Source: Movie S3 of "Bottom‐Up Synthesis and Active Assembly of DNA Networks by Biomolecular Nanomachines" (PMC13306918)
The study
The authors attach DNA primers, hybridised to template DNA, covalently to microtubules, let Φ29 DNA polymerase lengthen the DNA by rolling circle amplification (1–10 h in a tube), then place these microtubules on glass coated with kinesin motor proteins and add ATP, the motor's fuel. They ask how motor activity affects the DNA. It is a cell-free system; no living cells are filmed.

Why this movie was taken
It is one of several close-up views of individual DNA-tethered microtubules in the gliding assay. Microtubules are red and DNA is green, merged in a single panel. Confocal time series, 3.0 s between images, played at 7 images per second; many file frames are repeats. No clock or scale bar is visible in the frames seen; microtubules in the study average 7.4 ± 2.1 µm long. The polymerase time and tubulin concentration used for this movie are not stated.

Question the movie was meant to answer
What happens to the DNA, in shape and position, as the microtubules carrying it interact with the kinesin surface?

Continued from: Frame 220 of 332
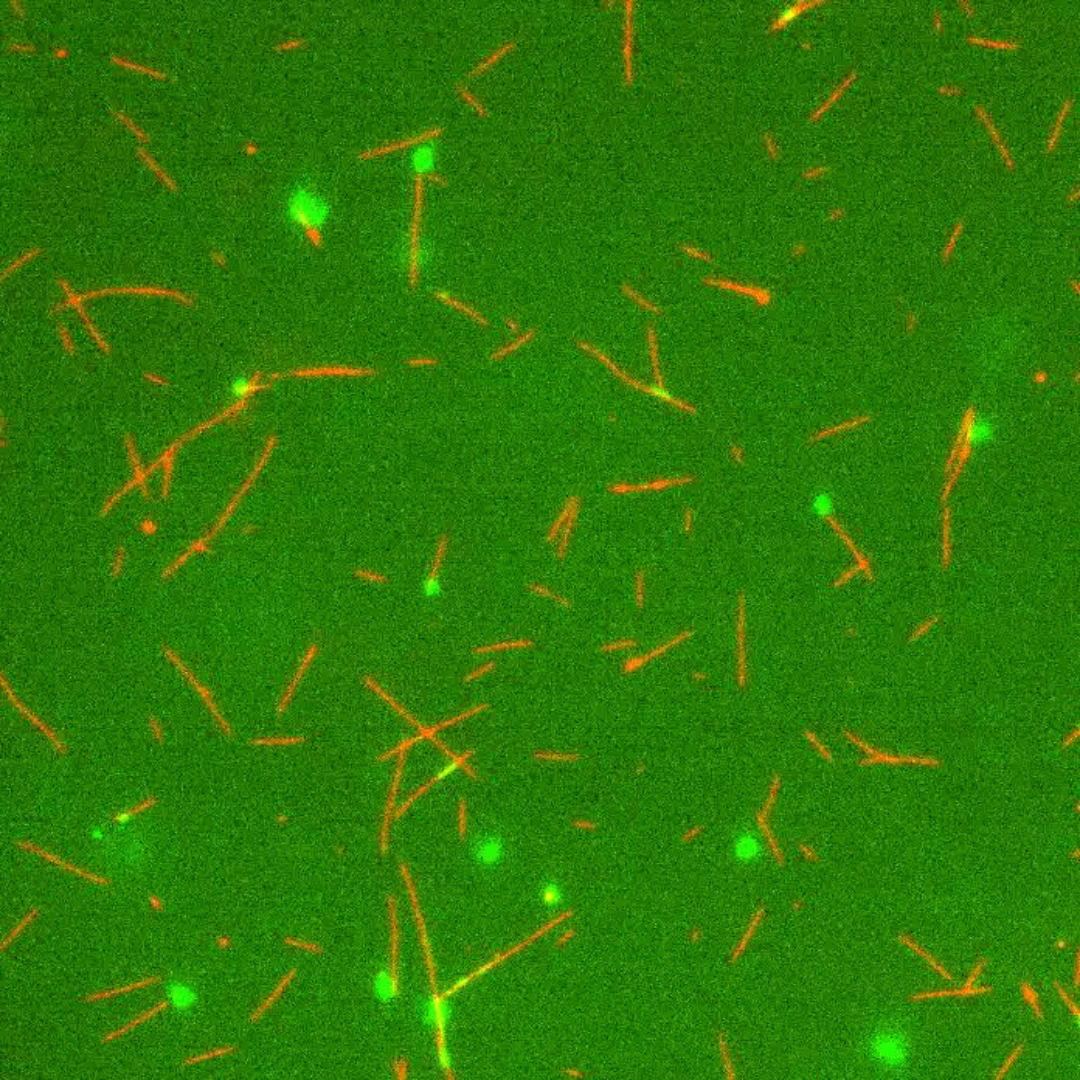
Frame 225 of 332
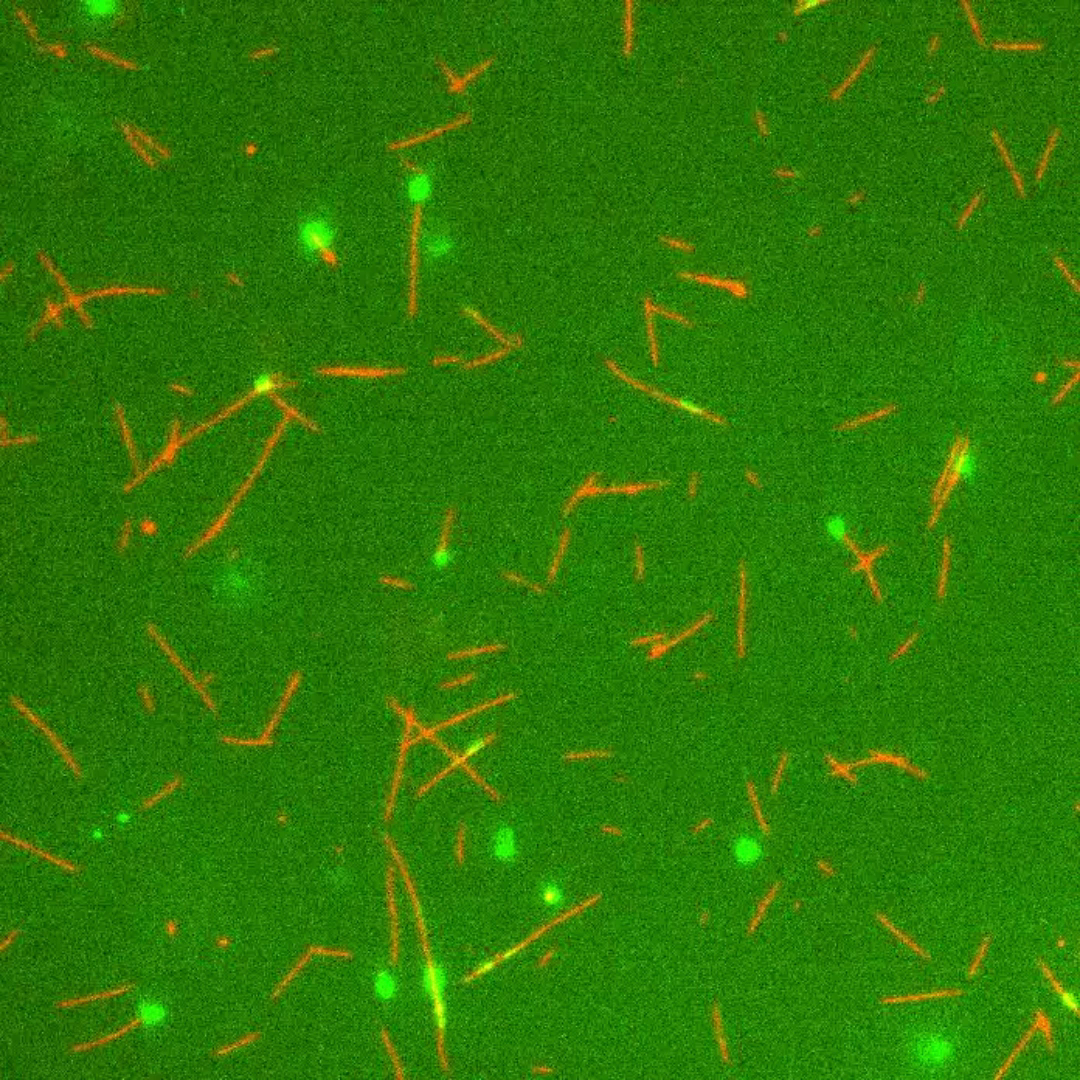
The new test of linkage fails: kinesin carries the diagonal microtubule off the one it crossed near the lower edge, opening a gap of about 2 µm in 3 s with no visible thread between them. Each keeps DNA on its own shaft, so their coils probably did not entangle, though a single strand could be too faint to see. Near the centre, a microtubule likewise glides off a neighbour's DNA patch, which stays on its shaft undeformed.

Tethered and untethered DNA now separate more clearly. At lower left a short microtubule slides about 2 µm past two small DNA spots without moving them. Both spots have kept their places since the recording began, so they are stuck to the glass and the microtubule merely crossed them. A diffuse patch overlying a long microtubule's shaft has moved sideways off it, as free DNA drifting in solution would, while that microtubule's compact clump still follows its rear. Transport therefore continues, but sustained stretching between microtubules remains unshown.

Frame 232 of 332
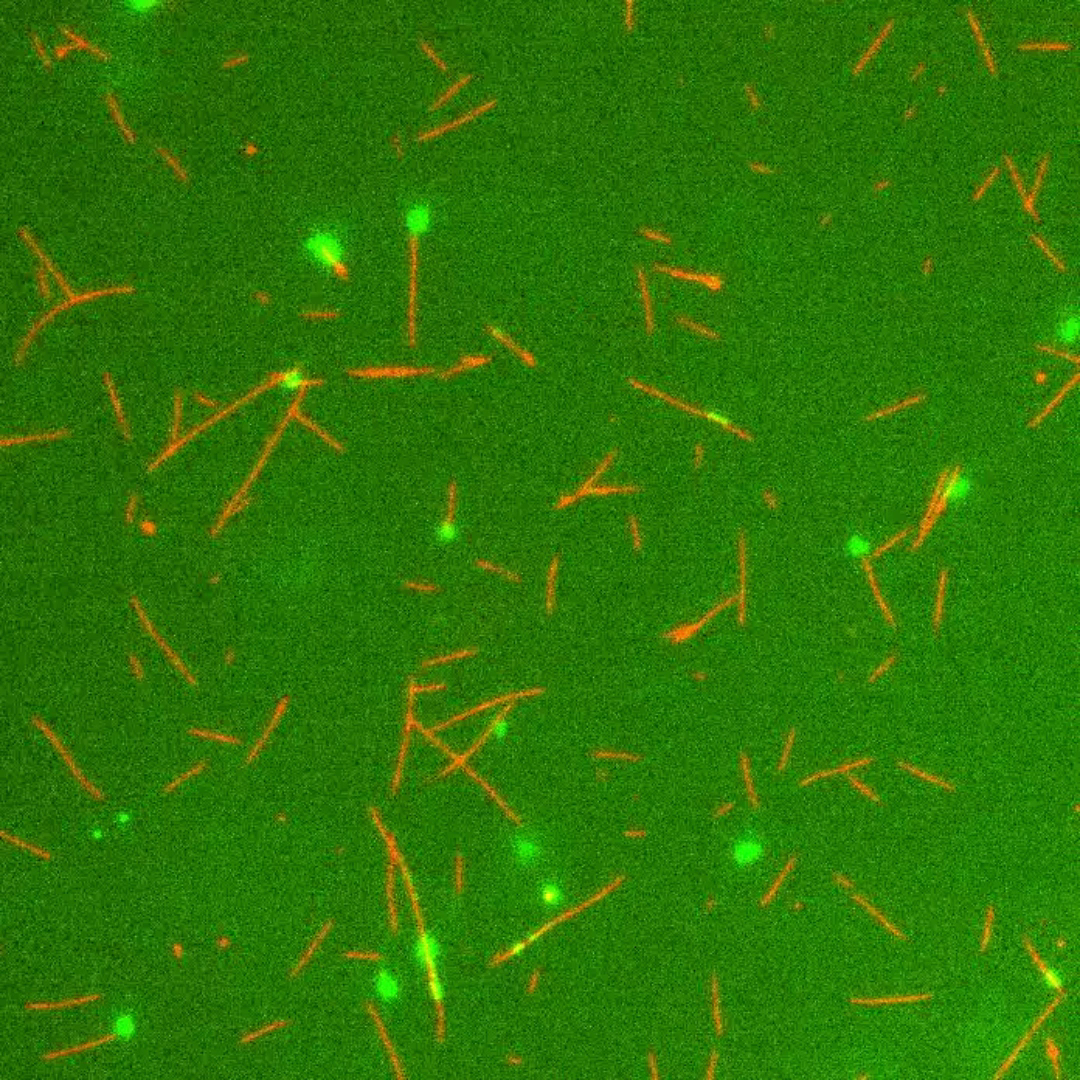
Kinesin keeps moving microtubules about 2 µm per exposure, and free, tethered and anchored DNA now behave differently. Compact clumps trail several microtubules at their own speed, including the long one near the large clump, while one clump beside a bundle stays on the glass as the bundle and its two DNA patches slide past. Two other clumps blur or disappear from focus, so they were probably floating free.

The largest clump and its short microtubule advance only a little over 1 µm. Viscous drag on a coil this size is far below kinesin's force, so brief sticking to the glass or few engaged motors is more likely.

On one microtubule in the crossing group, an elongated DNA patch has become a rounder spot beside the shaft, yet it has travelled along. A coil swinging on its tether would do this. To the right, two crossed microtubules have slid until their rear ends both lie near one clump, a new test of shared DNA; no thread spans them yet.

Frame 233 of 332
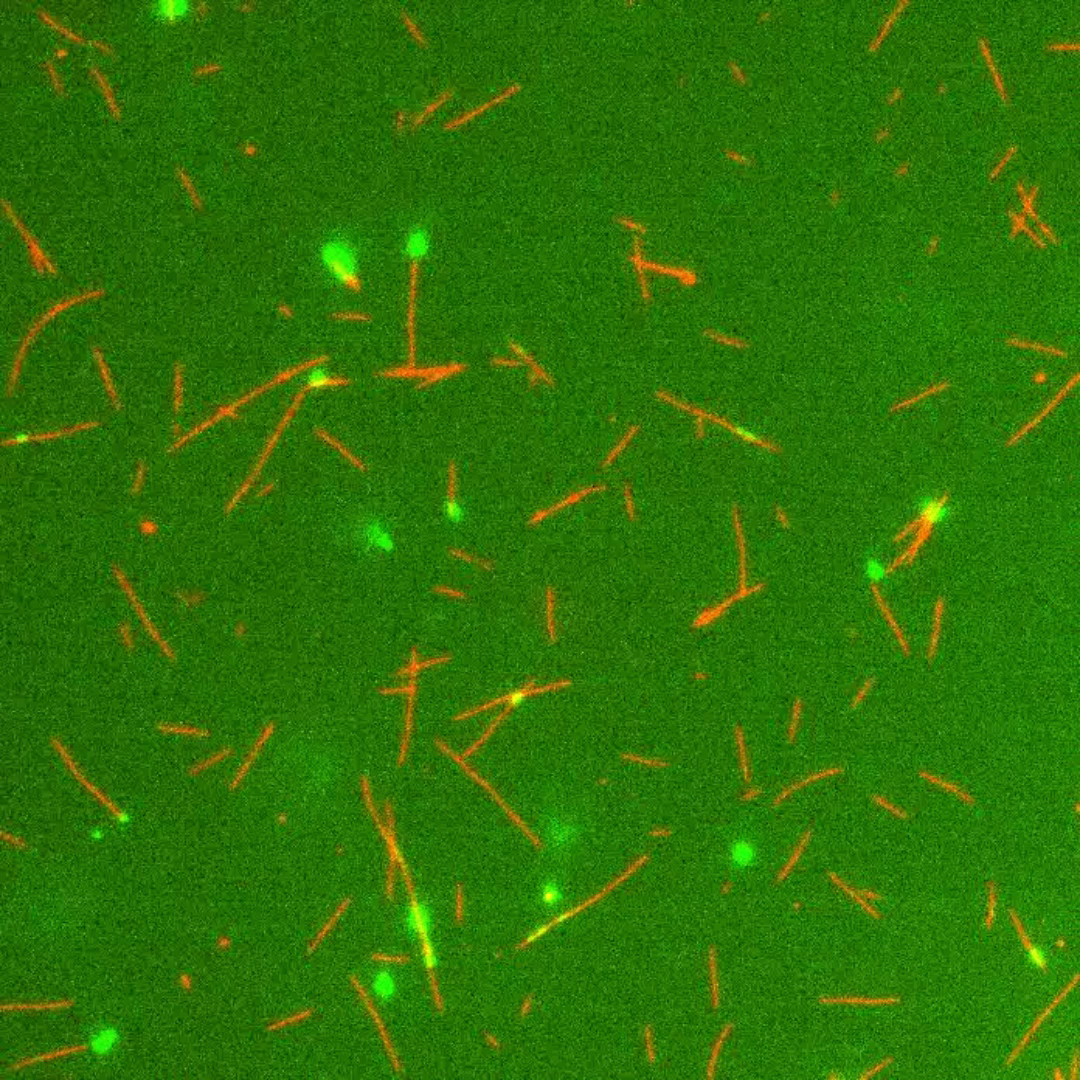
The test on the right ends without stretching. Within 3 s, kinesin carries the shorter of the two crossed microtubules into the neighbouring bundle, while the shared clump stays compact and follows the other's rear end by about 2 µm. The DNA therefore seems tethered to only one partner. Near the lower right corner another touching pair also parts, each sliding its own way, with a DNA patch riding on one and no visible thread between them.

The clump near that bundle moves about 2 µm with it, as tethered cargo would, whereas several clumps elsewhere stay on the glass. The largest clump again advances only about 1.4 µm with its short microtubule and is elongated along it, which suggests drag or brief sticking but could be partly overlap.

A diffuse clump, not on any microtubule, appears in mid-field, probably free DNA drifting into focus. In the crossing group, the swinging DNA spot now overlies a second microtubule, giving another chance to entangle.

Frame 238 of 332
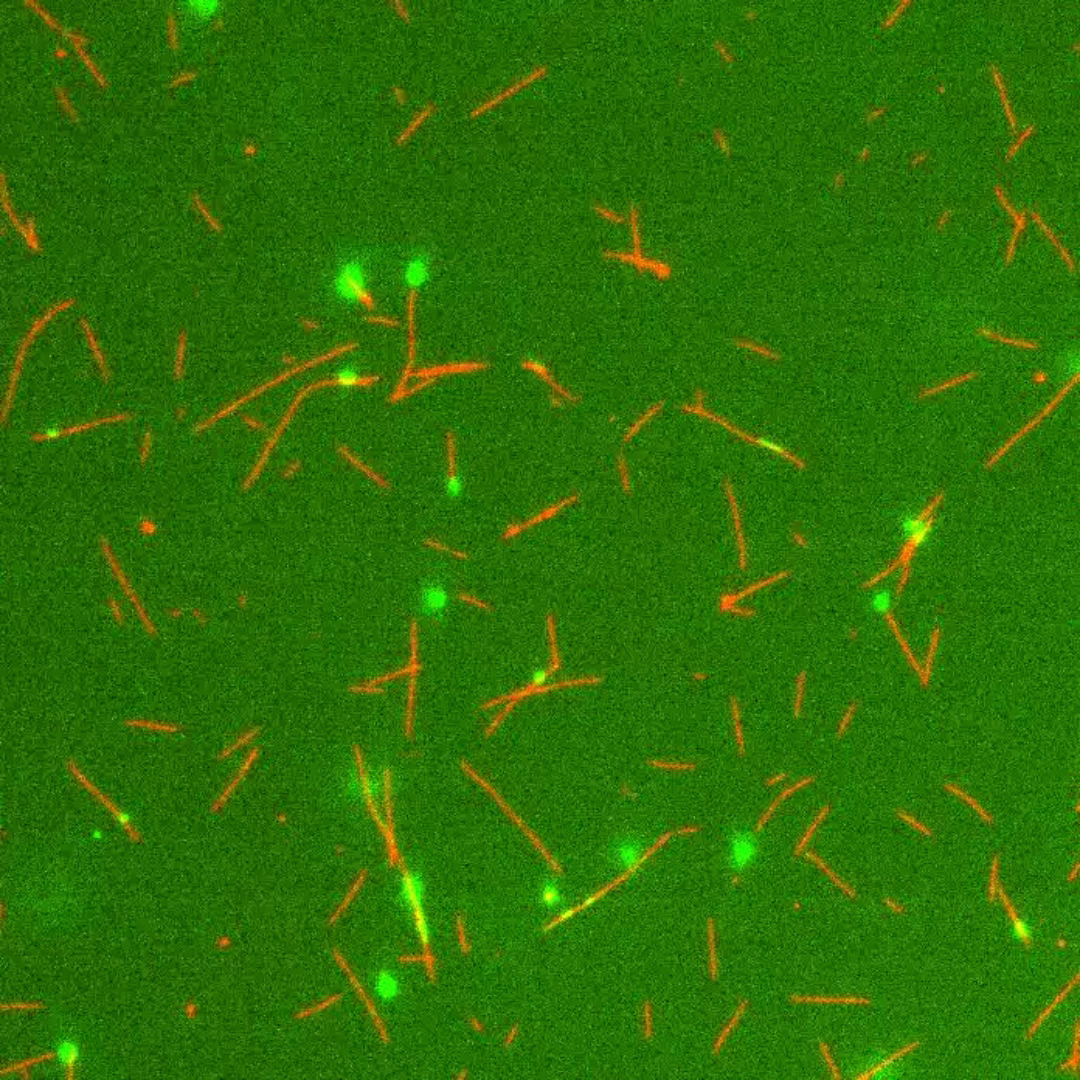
Kinesin again carries tethered DNA about 2 µm in 3 s, and still no thread spans separating microtubules. The largest clump, which was drawn out along its short microtubule, is rounder again after following it by nearly 2 µm. That fits a coil that briefly stuck and then relaxed, although changed overlap or focus could look similar.

In the crossing group, the compact DNA spot clears the long shaft and keeps pace with the diagonal microtubule, near its leading end, where it has ridden throughout the crossing. The overlap with the second microtubule therefore neither transferred nor visibly entangled it. At lower left, a microtubule slides about 2 µm past a spot that stays on the glass, so no firm link is evident.

The diffuse mid-field clump is gone and a sharper one lies almost 6 µm away. If they are the same DNA, it outpaced gliding, so flow carried it rather than motors.

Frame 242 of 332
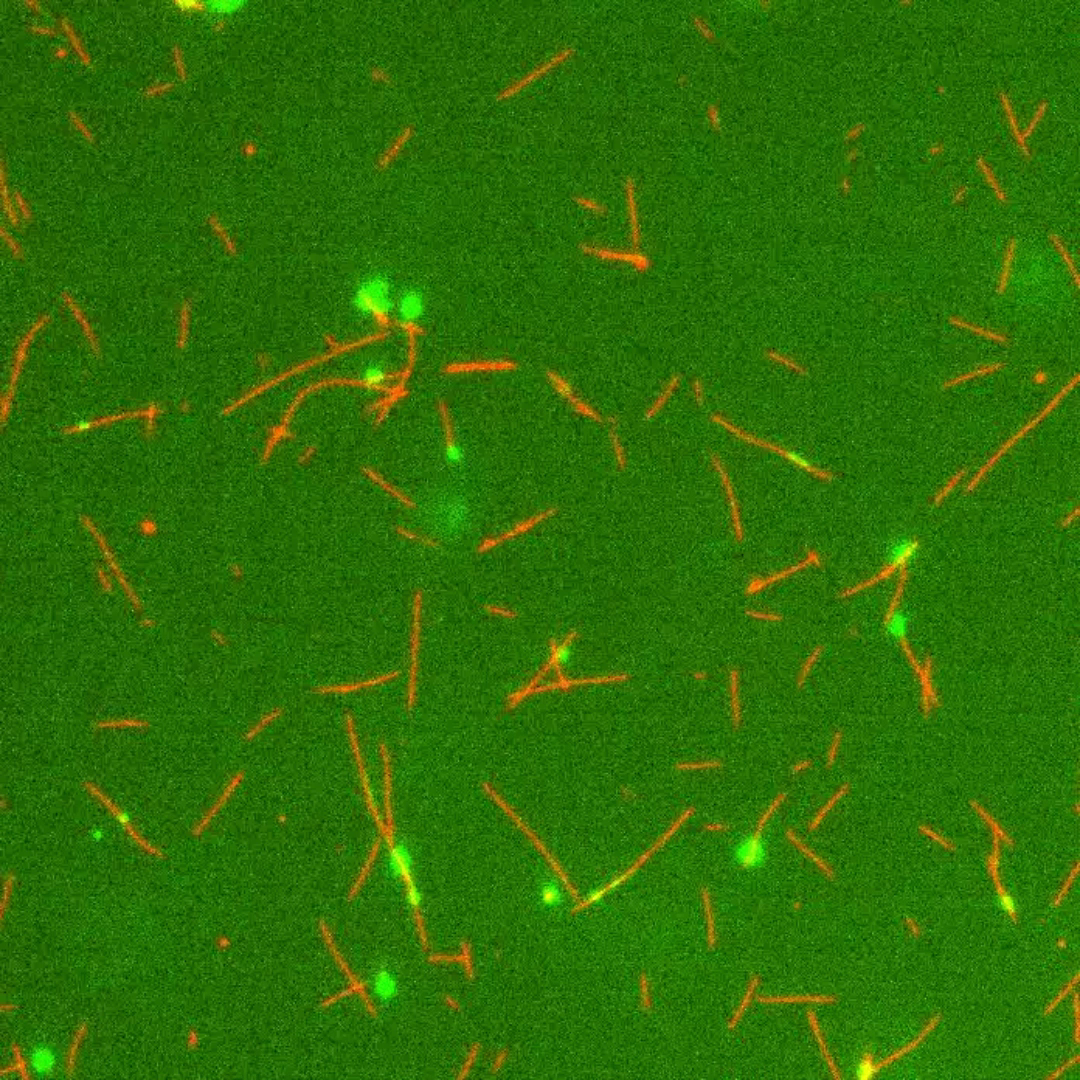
Kinesin brings two tethered DNA coils together, a more direct chance to entangle than a microtubule crossing a coil. In 3 s the largest clump advances about 1.8 µm with its short microtubule, while a second clump follows the rear of its own by over 2 µm. Their centres close from about 4.5 to 2.7 µm and their edges almost touch. Both remain compact, so no link is shown; a thread should appear only if they tangle and their microtubules then diverge.

The mid-field clump again moves almost 6 µm and blurs, strengthening the case for free DNA carried by flow. Another clump, beside the long microtubule's shaft, vanishes while that shaft's patch stays on, so it too was probably free.

The crossing-group spot again keeps pace with the diagonal microtubule near its leading end, supporting attachment there. At lower left, the spot on a microtubule's shaft stays in place as the microtubule slides beneath, so it is probably stuck to the glass.

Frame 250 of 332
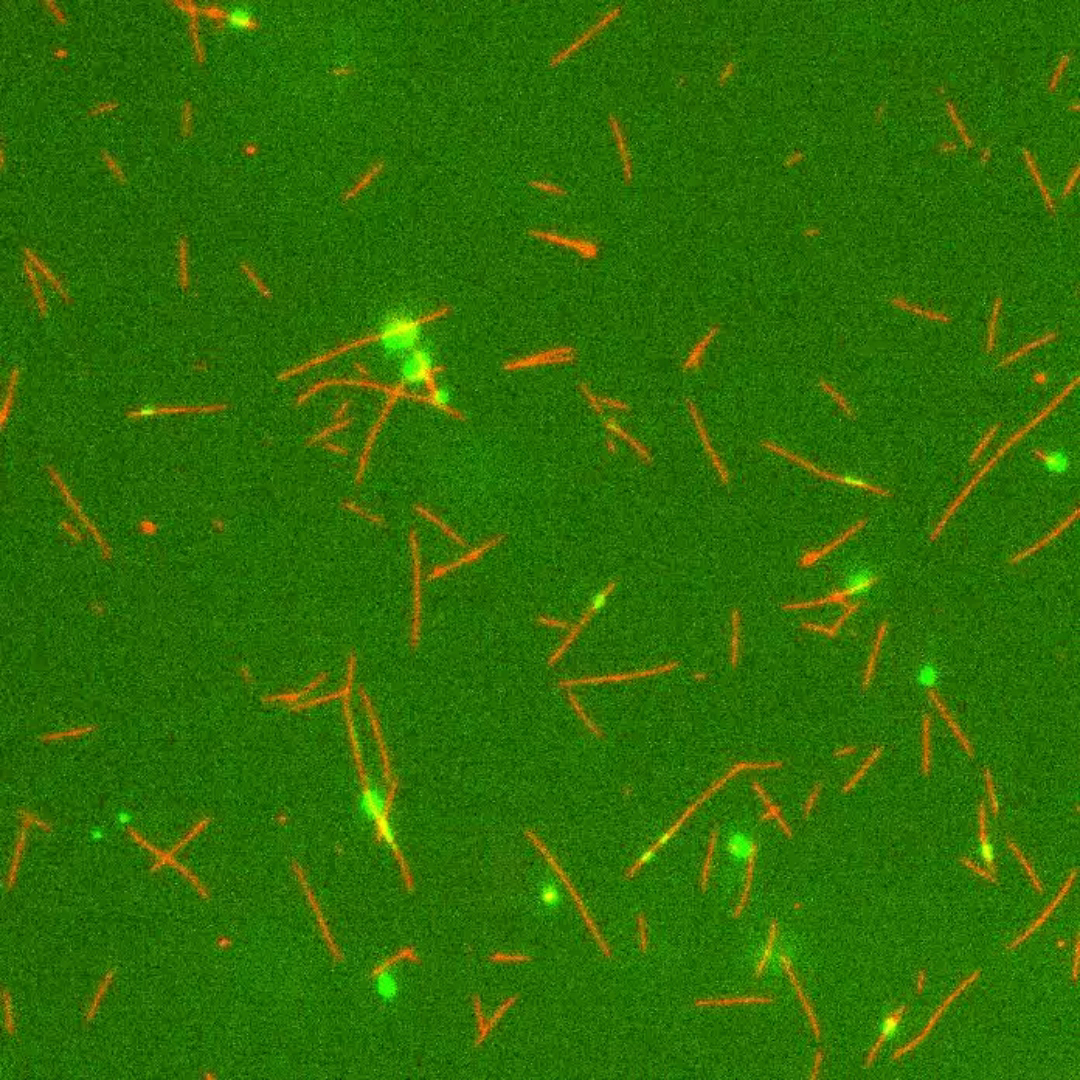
Kinesin is gathering several tethered DNA coils into one place while still pulling other pairs apart without a visible thread. Over about 6 s, the largest clump advances unevenly, about 1 µm then over 2 µm, again suggesting intermittent sticking. Two clumps trailing other microtubules and a small one on the curved microtubule converge with it into a nearly continuous chain, as a long microtubule slides beneath. Overlap cannot yet be told from entanglement; the chain should stretch if linked microtubules diverge.

On the right, two clumps instead separate from about 5 to 8 µm as their microtubules part, with no visible DNA between. The diagonal microtubule leaves the crossing group and its spot stays near its leading end, so that tether now looks secure and the spot was unlinked to the long shaft. At lower left, the glass-bound spot is left behind completely. The diffuse mid-field clump moves about 4 µm, then fades, as drifting free DNA would.

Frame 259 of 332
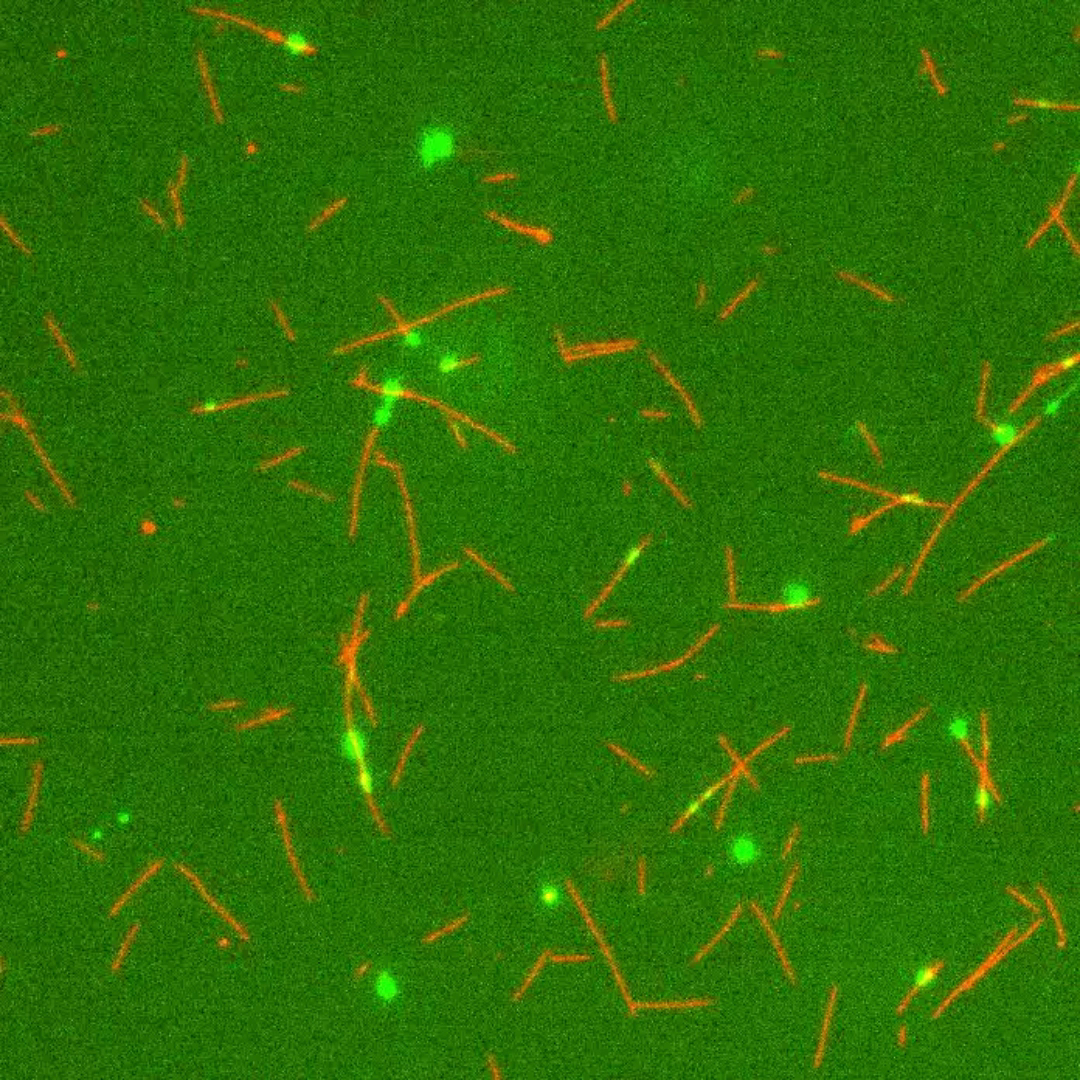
Kinesin disperses the DNA chain, so crowding had not locked the coils into one network. Over about 6 s, the largest clump blurs and then fades from its site, probably because it came off its microtubule and floated away. Another compact coil drifts into focus nearby without a microtubule, as free DNA would. From the chain, one small clump trails a microtubule away while another moves oppositely with a short microtubule; about 3 µm opens between them with no visible thread.

Two new candidates for stretching appear. DNA at the curved microtubule now forms two nearly touching lobes about 2 µm apart, the farther one just behind a departing microtubule; shared coils being pulled apart or two adjoining clumps would both look like this. At the right edge, the rear of the longest microtubule enters view with DNA drawn into a line behind it. A distant attachment could tension that strand, but its other end is out of view.

